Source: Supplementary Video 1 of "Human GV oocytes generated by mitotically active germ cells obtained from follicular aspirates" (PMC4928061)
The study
The authors isolate cells they call female germline stem cells (faFGSCs) from small pieces of human ovarian tissue found in follicular aspirates, the fluid left after egg retrieval at IVF centres. They select the cells with an antibody against DDX4, grow them as lines on a layer of inactivated mouse STO feeder cells, and test their properties and potential in culture.

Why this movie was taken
It is part of the tests of what faFGSCs do when the feeder layer is withdrawn. Human faFGSCs were plated at low density without feeders, in stem cell medium, and filmed from about 12 h to 23 h of culture. Single grey panel, phase contrast, 4x objective, no fluorescent marker. Frames were taken every 10 or 15 min (which one is not stated for this movie); no clock is printed. The black arrow marks the germ cell the authors follow. Scale bar 100 µm.

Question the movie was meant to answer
How do the shape, size and behaviour of individual faFGSCs, in particular the arrowed cell, change or stay the same over this period without feeder cells?

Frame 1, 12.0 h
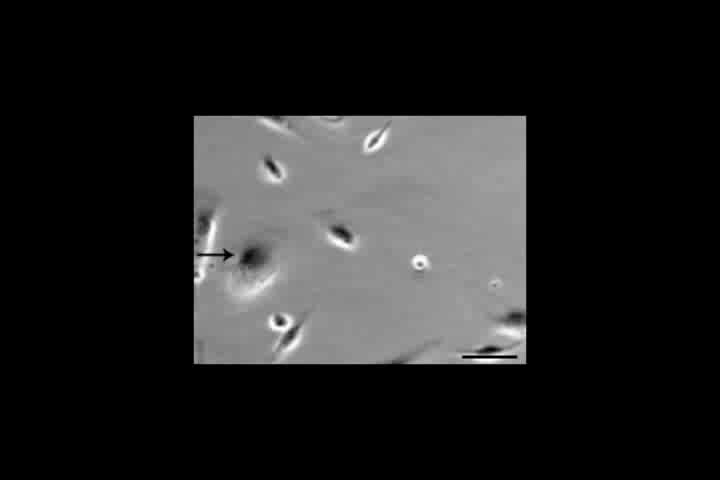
Human ovarian cells, selected with an anti-DDX4 antibody and expanded as faFGSC lines, are here living without the STO feeders that normally supply them with matrix, contacts and secreted factors. At low density each cell must rely on the dish surface, the medium and whatever its sparse neighbours secrete, so the film asks whether it keeps a compact stem-like form or spreads, enlarges, moves, divides or dies. DDX4 is a germline marker, although its use to sort live ovarian cells is debated, and nothing in this unlabelled view reports identity.

By 12 h most cells have attached, but to different degrees. Several are short spindles about 50 µm long with tapered ends, implying adhesion and a polarised cytoskeleton. A few remain small, round and strongly haloed, as thick, weakly attached cells are; they could be unspread, rounding for mitosis or dying, and one frame cannot decide. The arrowed cell already differs: its dark, thick central body lies beside a broad, thinner zone ending in a bright curved rim, together spanning roughly 90 µm. It is probably well spread, with the nucleus and organelles gathered in the dark region and a thin lamella reaching the rim. Whether it is still growing, or is simply flattened, needs later frames.

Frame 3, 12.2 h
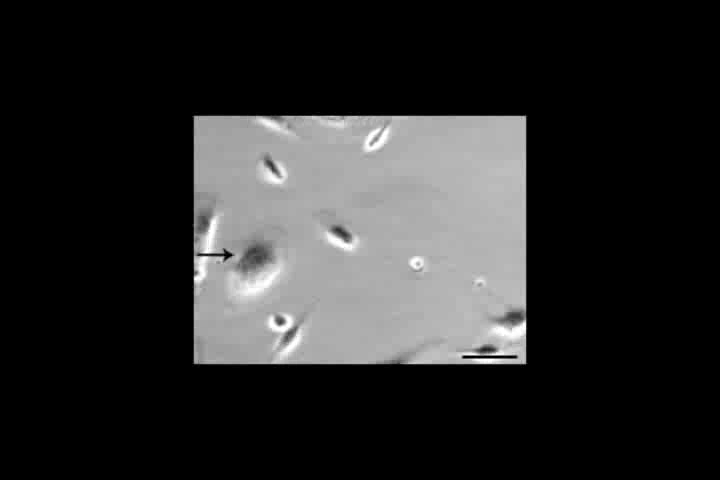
Over this single step the attached cells hold their ground, while the least attached body moves. The spindles keep their positions, axes and tapered ends, so their adhesions and polarised cytoskeleton look stable without feeders. The smallest faint body shifts about 30 µm toward the centre of the field in 10-15 minutes. That is fast for a crawling cell, and it shows no protrusion, so it is probably drifting loose as debris or a poorly attached cell. The brighter round cell nearby moves only about 6 µm, and the one beside a spindle stays put, suggesting firmer hold.

The arrowed cell stays in place and remains the largest fully visible cell. Its dark body looks broader and less dense, possibly because cytoplasm is redistributing, but the whole field also brightened, so this is not yet clear spreading. I would soften my earlier lamella reading: neighbours are also bright on that same side, so the curved rim may be largely optical shading of a thick cell. No division or death is visible.

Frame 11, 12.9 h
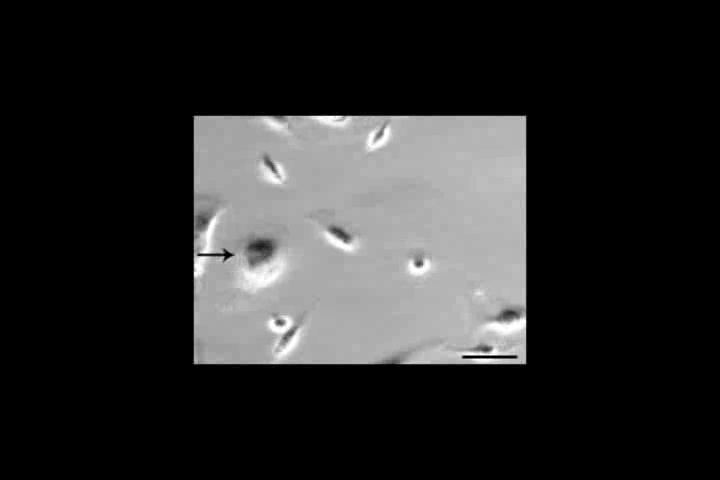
The arrowed cell is drawing itself in and shifting position while staying attached. Its oblique, drawn-out dark body becomes shorter and denser and moves about 15 µm away from its trailing lower flank. The bright rim follows, narrowing the whole cell from roughly 95 to 80 µm. The clearest change comes early, around 12.3-12.5 h. Actomyosin contraction with release of rear adhesions would produce this, and the faint patch left behind could be retraction fibres or thin membrane still stuck to the dish. The broadening I noted at 12.2 h was therefore not the start of sustained spreading. The cell has not rounded up, so mitosis or death is not indicated.

The spindles mostly stay anchored, though the central one has a slightly longer thin process and the large cell at the field's edge pushes a tip outward. The isolated round cell switches from bright to dark-centred without moving, probably by settling or changing thickness, since the other round cell does not change the same way.

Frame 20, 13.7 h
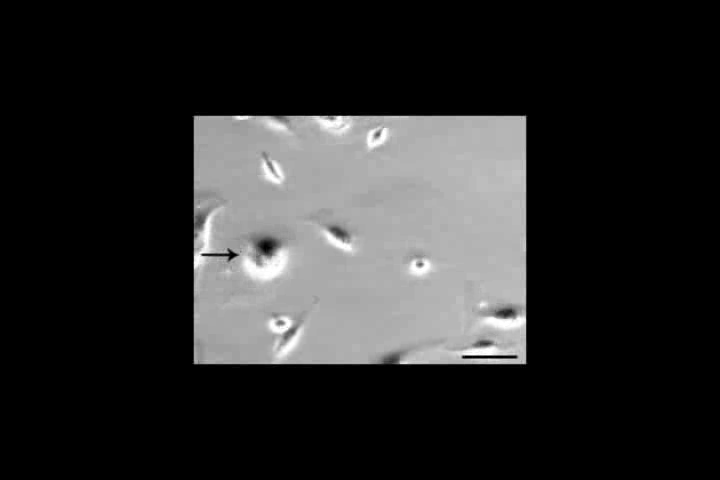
The arrowed cell keeps contracting and now thickens into a more compact, domed form. Its dark body gathers and darkens first, by about 13.2-13.3 h, then shrinks and shifts toward the upper flank. Meanwhile the lower margin withdraws about 20 µm, and the diffuse bright zone sharpens into a smooth crescent. Sustained actomyosin tension with loss of lower adhesions would explain this, and a small speck left outside the cell from 13.6 h may be torn membrane. A grainy patch emerges beside the dark body, probably cytoplasm previously hidden by it. The shrinking dark area need not mean nuclear condensation, because a thicker cell also strengthens phase shading.

My 12.9 h dismissal of mitosis or death was too firm: the cell is now partly rounding, so both remain possible alongside a contractile phase of migration. No furrow or blebbing is visible.

The neighbouring spindles mostly hold position, although the upper one near the field's edge shortens. The small bright body drifts steadily about 20 µm to the margin of a larger cell.

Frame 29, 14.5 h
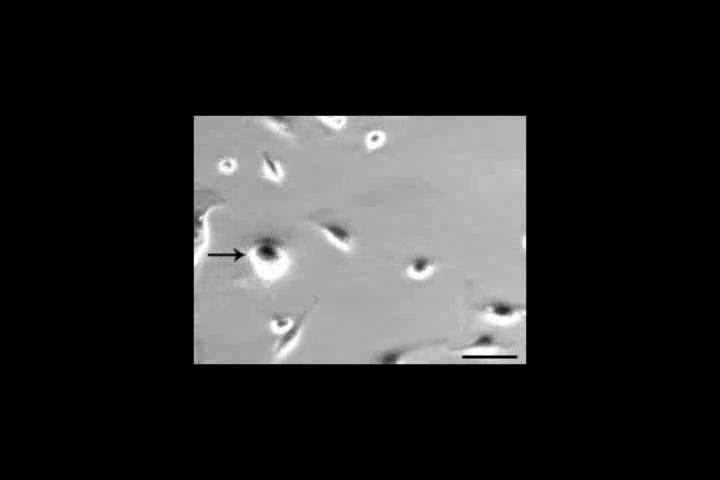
The arrowed cell keeps contracting, but not smoothly. The whole cell first lurches about 15 µm away from its left flank, with both margins and the dark body moving together, reaching furthest at about 14.1-14.3 h. It then springs most of the way back by 14.5 h. The anchored spindles stay put, so the cell itself moved; release of left-side adhesions followed by recoil on those that remain would do this. The net result is a left flank drawn in by about 10 µm and an opposite margin close to where it began. A faint patch left beside the lower margin probably marks membrane or fibres still stuck to the dish. Inside, the compact dark mass becomes lobed and patchy during the lurch, then gathers into an oval more fully enclosed by the bright rim. Thickening and repacking of the nucleus and organelles would explain this, though phase shading hides chromatin. Shrinkage over two hours is slower than typical mitotic rounding in cultured cells, but mitosis and death remain possible. No furrow or blebbing is visible.

Shape is also changing in its neighbours: the short cell near the upper edge rounds up, while the isolated round cell becomes darker and asymmetric. A round body enters and travels roughly 90 µm without visible protrusions, so it is probably loosely attached or drifting. The small body reaches the large cell's margin; sticking or uptake cannot be distinguished.

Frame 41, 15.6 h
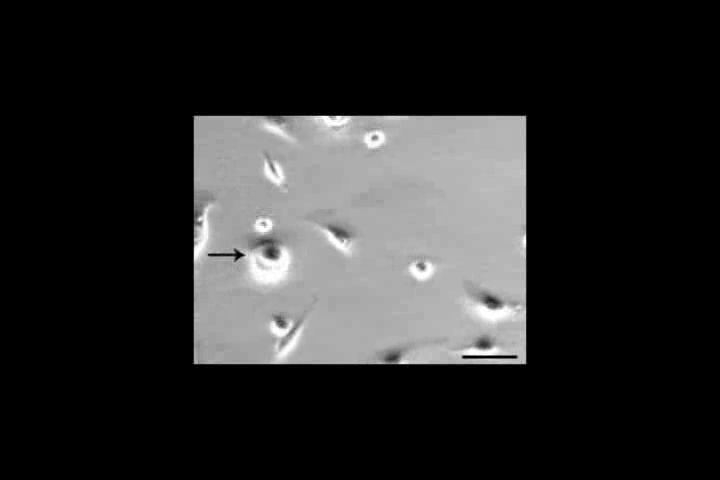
The arrowed cell has stopped shrinking and is now reshaping from a lopsided crescent into a rounder dome. Its outline stays near 75-85 µm, halo included, while the lower-left flank fills out and the faint patch beside it fades by 14.9 h. The dark body holds until about 15.2 h, then shrinks and shifts away from the arrow, as a grey arc appears inside the bright zone. The arc may be the true cell margin or a cytoplasmic fold, so my earlier widths probably included halo. Cortical tension with repacked organelles could explain this. There is still no furrow or blebbing; three hours of gradual rounding makes ordinary mitosis less likely, though not excluded.

The drifting round body travels about 120 µm, then slows beside the arrowed cell; contact is not yet clear.

Without feeders, other cells still move: the lower-right cell advances about 20 µm, extending a process ahead and leaving a thin tail, as crawling cells do. The large edge cell retracts its tip, and the isolated round cell becomes more evenly haloed.

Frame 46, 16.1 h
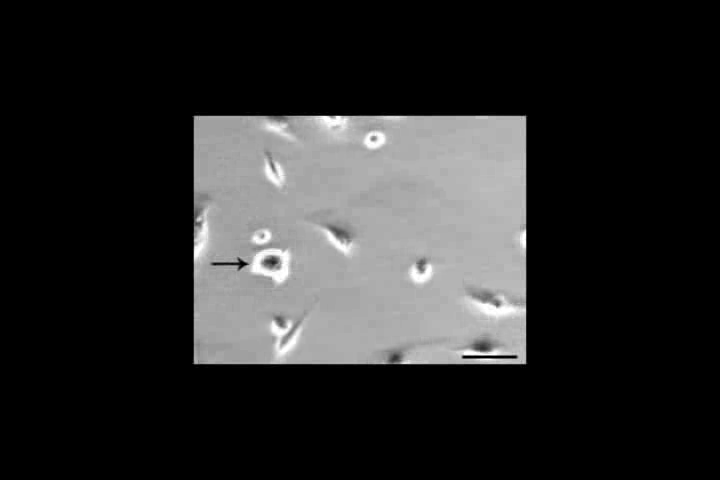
The arrowed cell changes state abruptly, becoming a compact, angular body with a dark centre. Its dark body first broadens and turns lobed toward the upper flank, from 15.7 to 16.0 h. Then, within a single 10-15 minute step, the lopsided bright crescent gives way to an even rim with pointed corners, and the outline falls by roughly a quarter, to a mean width of about 66 µm and 75 µm across the corners, halo included. Sudden cortical contraction around remaining attachment points could do this. Alternatively, a thick, loosely held cell may have settled and begun gripping the dish. Neighbours barely change, so a field-wide focus shift is unlikely, but a change in this cell's height would alter the halo, so my earlier contraction readings may be partly optical. No furrow or blebbing is visible.

The drifting round body moves about 20 µm and reaches the arrowed cell's upper margin by 15.9 h. It stays put when that margin withdraws, which argues against firm adhesion between them. The lower-right cell lengthens and its dark body thins, suggesting continued spreading, while the spindles hold.

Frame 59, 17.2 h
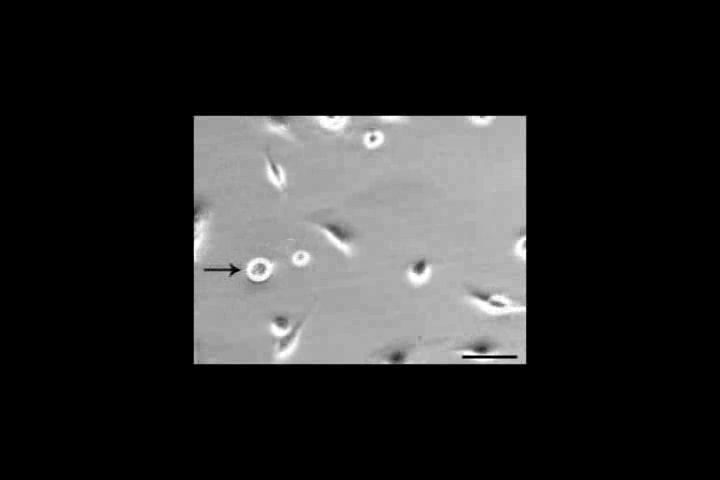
The arrowed cell gives up its remaining corner attachments and becomes a smooth sphere. Its angular outline shrinks from about 65 to 50 µm by 16.2 h, with small tags at the edges. By 16.4 h it is an even ring of roughly 45 µm, halo included, around a grainy centre. Cortical actomyosin tension with loss of adhesions fits this, and it weakens my suggestion that the cell was settling onto the dish. Such fast final rounding also makes mitosis more plausible than I said at 15.6 h, although detachment stress or early death fits too. No furrow or blebbing is visible, and roundness alone does not indicate an oocyte-like state.

Mostly after 16.7 h, the cell shifts about 25 µm without visible protrusions, so it is probably loosely held. The smaller round body travels about 80 µm, mostly the other way. A single uniform current is therefore unlikely, and the two are not firmly bound. The central spindle stays anchored, so detachment is not general.

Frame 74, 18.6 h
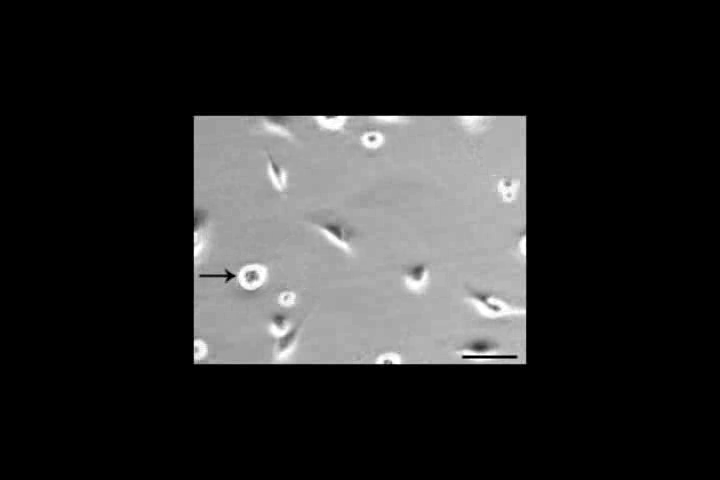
The arrowed cell stays rounded with a grainy core and is steadily widening. Its outline grows from about 46 to 51 µm, halo included, continuing a slight rise that began once it became round at 16.4 h. The round body nearby and the rounded cell near the upper edge keep their sizes, so a field-wide focus change does not explain it. Swelling, slight flattening or a height change in this cell could, so it is not yet evidence of growth. It has now been round for about two hours without a furrow, making ordinary mitosis less likely than I said at 17.2 h, though delayed mitosis remains possible. The outline has not broken up, giving no clear sign of death. A small tag persists on one flank, but the cell still shifts about 18 µm, so any anchorage is weak.

Rounding is not unique to it: between 17.4 and 17.7 h, the flat cell at the lower edge gives way to a haloed sphere, with specks beside it like retraction remnants. Rapid contraction and de-adhesion would explain both.

The small round body travels on past the arrowed cell, pausing midway. A knobbly, two-lobed body drifts in; it could be a dying cell, a doublet or a recent division. Most spindles hold.

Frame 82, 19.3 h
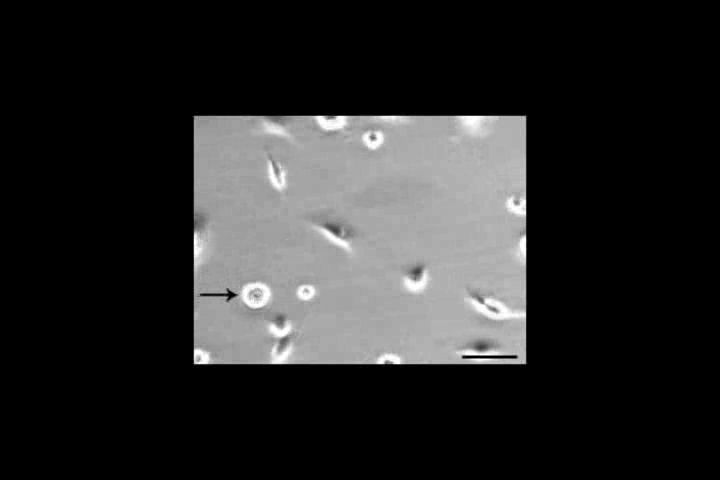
The arrowed cell remains a weakly held sphere and shows no further enlargement, staying near 50 µm across including its halo. Its flank tag disappears by about 18.9 h, leaving a smoother outline, so its last visible anchorage has probably gone. It shifts about 33 µm without protrusions, more like passive displacement than crawling. Late on, its dark, clumped core becomes paler and evenly granular; spreading organelles or a small height change could explain this, and the nucleus cannot be resolved. Nearly three hours round without a furrow further weakens ordinary mitosis, while the intact outline gives no clear sign of death.

The small round body travels about 36 µm in a different direction, widening the gap between them, so the two are not bound.

The lower spindle now contracts: its long thin process largely vanishes around 19.2 h and its body becomes shorter and more strongly haloed. Loss of adhesion at the tip with actomyosin pulling would do this. Its neighbour and the central spindle hold, so anchorage is being lost cell by cell.

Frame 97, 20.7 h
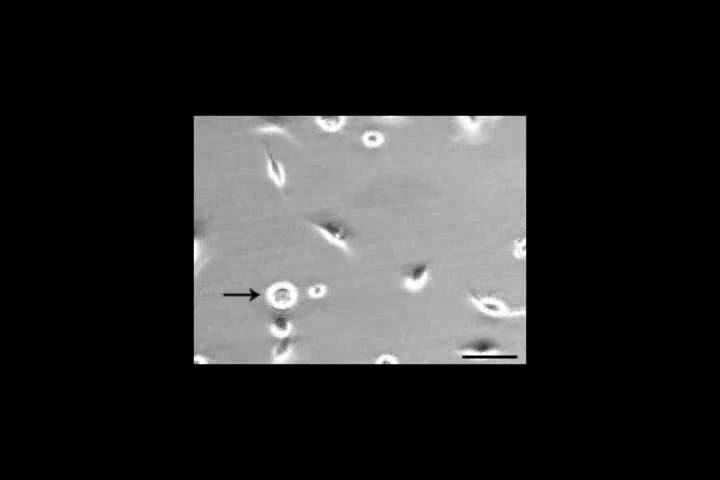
The arrowed cell is still a detached sphere and resumes its slow widening, from about 51 to 55 µm across, halo included. Most of this comes by 19.8 h and the rest creeps on. Its dark granular core stays about 25 µm wide while the bright zone around it thickens, and the core becomes patchier and paler. The round cell near the upper edge and the small round body keep their sizes, so the change belongs to this cell. Slight swelling, early flattening or a height change could each explain it, and it is still too little to call growth. Over four hours round without a furrow makes ordinary mitosis unlikely, and the intact margin gives no clear sign of death.

The cell moves about 28 µm by 19.6 h, then creeps roughly 18 µm more without visible protrusions. This closes in on the small round body, after which both drift slowly the same way with a gap between them. Shared fluid motion is the simplest explanation; attraction or adhesion is not shown. The cell now also lies almost against the small cell below, which barely moves, so contact there is possible.

The central and upper-left spindles stay anchored, and a broad, flat cell extends further into view at the upper edge, so this surface still supports adhesion and spreading for some cells.

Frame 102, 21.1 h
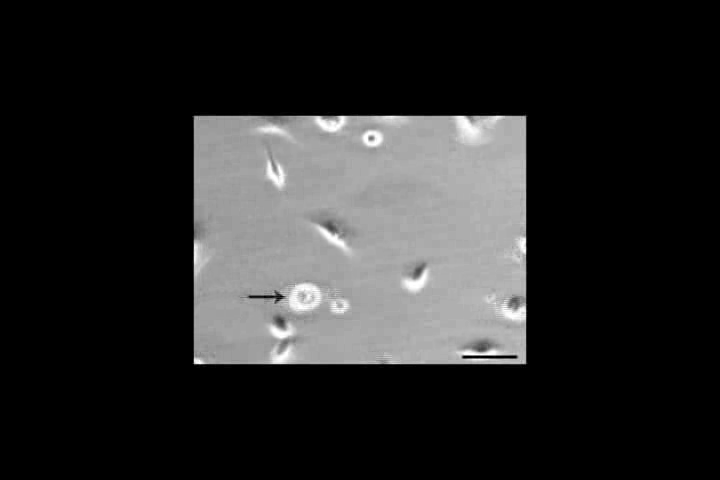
The arrowed cell remains a loose sphere carried across the dish. It moves about 43 µm without protrusions and leaves behind the small cell below it, which stays put, so any contact suggested at 20.7 h was not firm adhesion. The small round body travels alongside at first, then veers off about 20 µm in the last step while the arrowed cell keeps to its own course. Shared fluid motion fits the first part, and the two are again shown not to be bound. The arrowed outline edges up to about 57 µm, halo included, with no furrow or breakup; its paler, patchier core is ambiguous because frame blending blurs moving cells.

The clearest active change is in the lower-right crawling cell, which collapses from a spindle to a thick, rounded body within one step around 20.8 h. It then shifts toward the process that had trailed behind it, out toward the field's edge, and leaves a small fragment near its former front. Front adhesions probably failed under actomyosin tension while the rear process still held, which reverses the direction of its earlier advance. At the edge above it, the lobed body gives way to shrinking, scattered fragments; a dying cell breaking up, or one leaving view, could do this. The upper-left spindle also loses its fine lower tail, though the central spindle holds.

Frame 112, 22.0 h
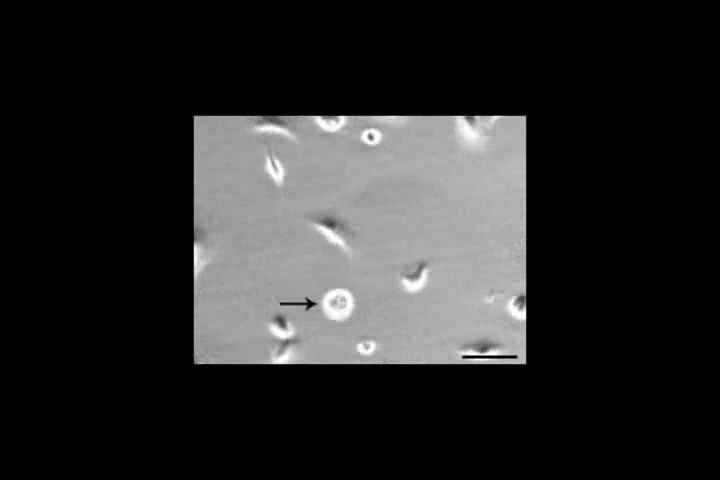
The arrowed cell remains a detached sphere, still unable to regrip the dish. It stays almost in place until 21.6 h, then travels a net 60 µm or so by 22.0 h without visible protrusions, which looks like passive transport. The small round body moves about 35 µm in the first step, slows over the next two, then veers sharply by about 50 µm between 21.7 and 21.8 h, roughly at right angles to the larger cell's path. Shared flow alone is therefore a poor account; local eddies, different heights or brief weak tethers could separate them.

The arrowed outline still creeps outward, from about 57 to 60 µm, halo included, while the small body stays near 30-33 µm. The widening therefore continues at much the same slow pace, as gradual swelling would, although a change in this cell's height is not excluded. Its core resolves into darker lobes and, by 22.0 h, a small ring-like structure off centre. This could be a vacuole, nucleus or surface bulge, and rotation could have brought it into view. The margin stays smooth and unfurrowed.

The cell that collapsed at 20.8 h advances only about 10 µm, mostly early, leaving its fragment behind. The central spindle holds, so adhesion here still depends on the individual cell.

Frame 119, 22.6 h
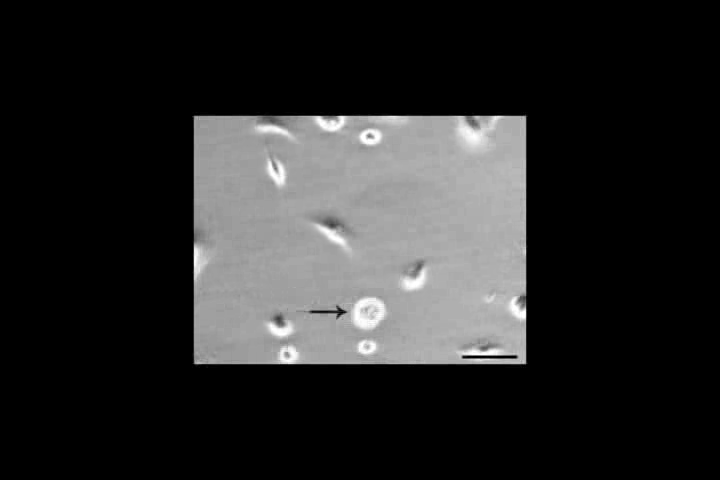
The arrowed cell still cannot regrip the dish and is carried along as a detached sphere. It barely moves until 22.2 h, shifts about 25 µm by 22.5 h, pauses, then jumps about 30 µm in the last step, with no visible protrusion. The small round body swings about 10 µm to one side by 22.4 h and returns to almost the same spot as the larger cell comes alongside, so it is probably now weakly tethered to the dish. The arrowed outline is now about 60-62 µm, halo included, with no furrow or breakup. Its ring-like structure is lost by 22.2 h as the granular core changes pattern, so rotation of the sphere or shifting organelles fits better than a stable, fixed landmark.

A second cell appears to repeat the fate of the arrowed one: the contracted cell at the lower edge becomes a haloed sphere about 35 µm across within the last step. Abrupt loss of its remaining adhesions under cortical tension would explain this, although early mitosis is possible. The attached cell just above it and the central spindle hold, so detachment remains cell by cell.

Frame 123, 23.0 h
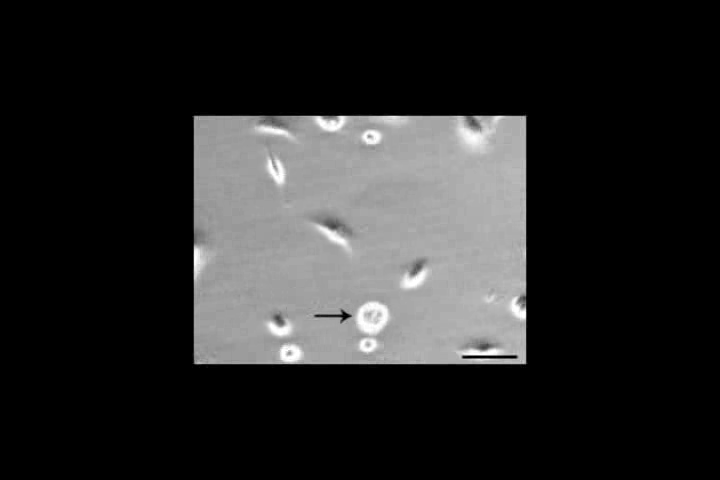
The arrowed cell ends the film as a detached, intact sphere, round for about 6.5 hours without dividing or spreading again. It shifts about 7 µm by 22.8 h, pauses, then moves another 3-4 µm, and its outline holds at about 61 µm, halo included. Its granular core remains patchy and the margin smooth, so there is no clear division or death. The outline had widened slowly and almost continuously from about 44 µm at 16.4 h, while other round cells kept their size, so a real swelling of this cell is plausible. However, the bright zone thickened and the core paled without the dark centre enlarging, so optical height may contribute; neither biosynthetic growth nor an oocyte-like state is shown.

The small round body now also moves about 5 µm toward it in the last step, so the gap between their halos narrows from about 18 to 6 µm. Slow drift could bring them together, while true contact or adhesion is unproven.

The isolated cell, round when the film began, becomes sleeker and more elongated by 22.8 h, with its grainy flank drawn in, suggesting that its cytoskeleton repolarises on surviving adhesions. The central spindle still grips. Without feeders, fates have diverged cell by cell.

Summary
Human ovarian cells sorted with an anti-DDX4 antibody must hold the dish without feeders, and shape reflects the balance between adhesion and cortical tension. At 12 h the arrowed cell is attached, broad and asymmetric. It draws in and thickens until about 14.5 h, lurching about 15 µm and recoiling on the way, becomes domed by 15.6 h, then contracts abruptly around 16.1 h. By 16.4 h it is a smooth sphere of about 44 µm, halo included. Actomyosin contraction with failing adhesions is the likeliest cause, though phase shading exaggerates some early changes. From 17.2 h the sphere travels a net 220 µm or so without visible protrusions, probably carried passively. Its outline widens slowly and almost continuously to about 61 µm by 22.6 h; no furrow, breakup or respreading is seen. Neighbours diverge: the central spindle stays anchored, the lower-right cell crawls and then collapses back toward its trailing process (20.8 h), the flat cell at the lower edge (17.6 h) and the lower spindle (22.6 h) round up, a flat cell extends into view at the upper edge, and the initially round isolated cell becomes polarised. Adhesion is therefore lost or gained cell by cell.

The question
The movie answers partly. Shape and behaviour are clear for the arrowed cell: it is attached and irregular at 12.0 and 14.5 h, spherical by 17.2 h, and mobile but still round at 21.1 and 23.0 h. Size is less certain. Its projected outline first shrinks, then grows by about 40% in diameter between 16.4 and 23.0 h (about 30% from 17.2 h). Other round cells do not widen, making a field-wide optical effect unlikely and real enlargement plausible; the cell's own height could still contribute, because the bright outer zone thickens while the dark core does not grow. Neighbours keep, lose or gain elongated shape. The film cannot show germline identity, oocyte-like differentiation, or that missing feeders cause these changes. In the companion film, arrowed cells co-cultured with granulosa cells also round up, so rounding itself does not report the absence of other cells.

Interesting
1. The arrowed sphere widens for about six hours after rounding, while the small round body nearby stays near 32 µm. If the outline tracks the true surface, its volume more than doubles, which could mean osmotic swelling, early necrosis or growth. Confidence: moderate for the widening, low for the cause. Confocal volume with a membrane dye, viability dye and protein-synthesis labelling would separate these.

2. The short cell near the upper edge rounds by 14.5 h and remains round, almost in place, to 23.0 h, without dividing. It may be alive but contracted on a small remaining anchor, arrested in mitosis, or dying. Confidence: high for the persistence, low for the state. Live DNA, caspase and actin reporters, plus ROCK inhibition, would help.

3. The isolated round cell gains an asymmetric, elongated form while the arrowed cell loses its attachment. Cells may differ in integrins or deposited matrix, or be different cell types; DDX4-antibody-sorted ovarian cells have been disputed as germ cells (PMC4908409, PMC7052271). Confidence: moderate. Laminin or fibronectin coating, feeder-containing controls, and single-cell tracking followed by DDX4 and integrin staining would test this.

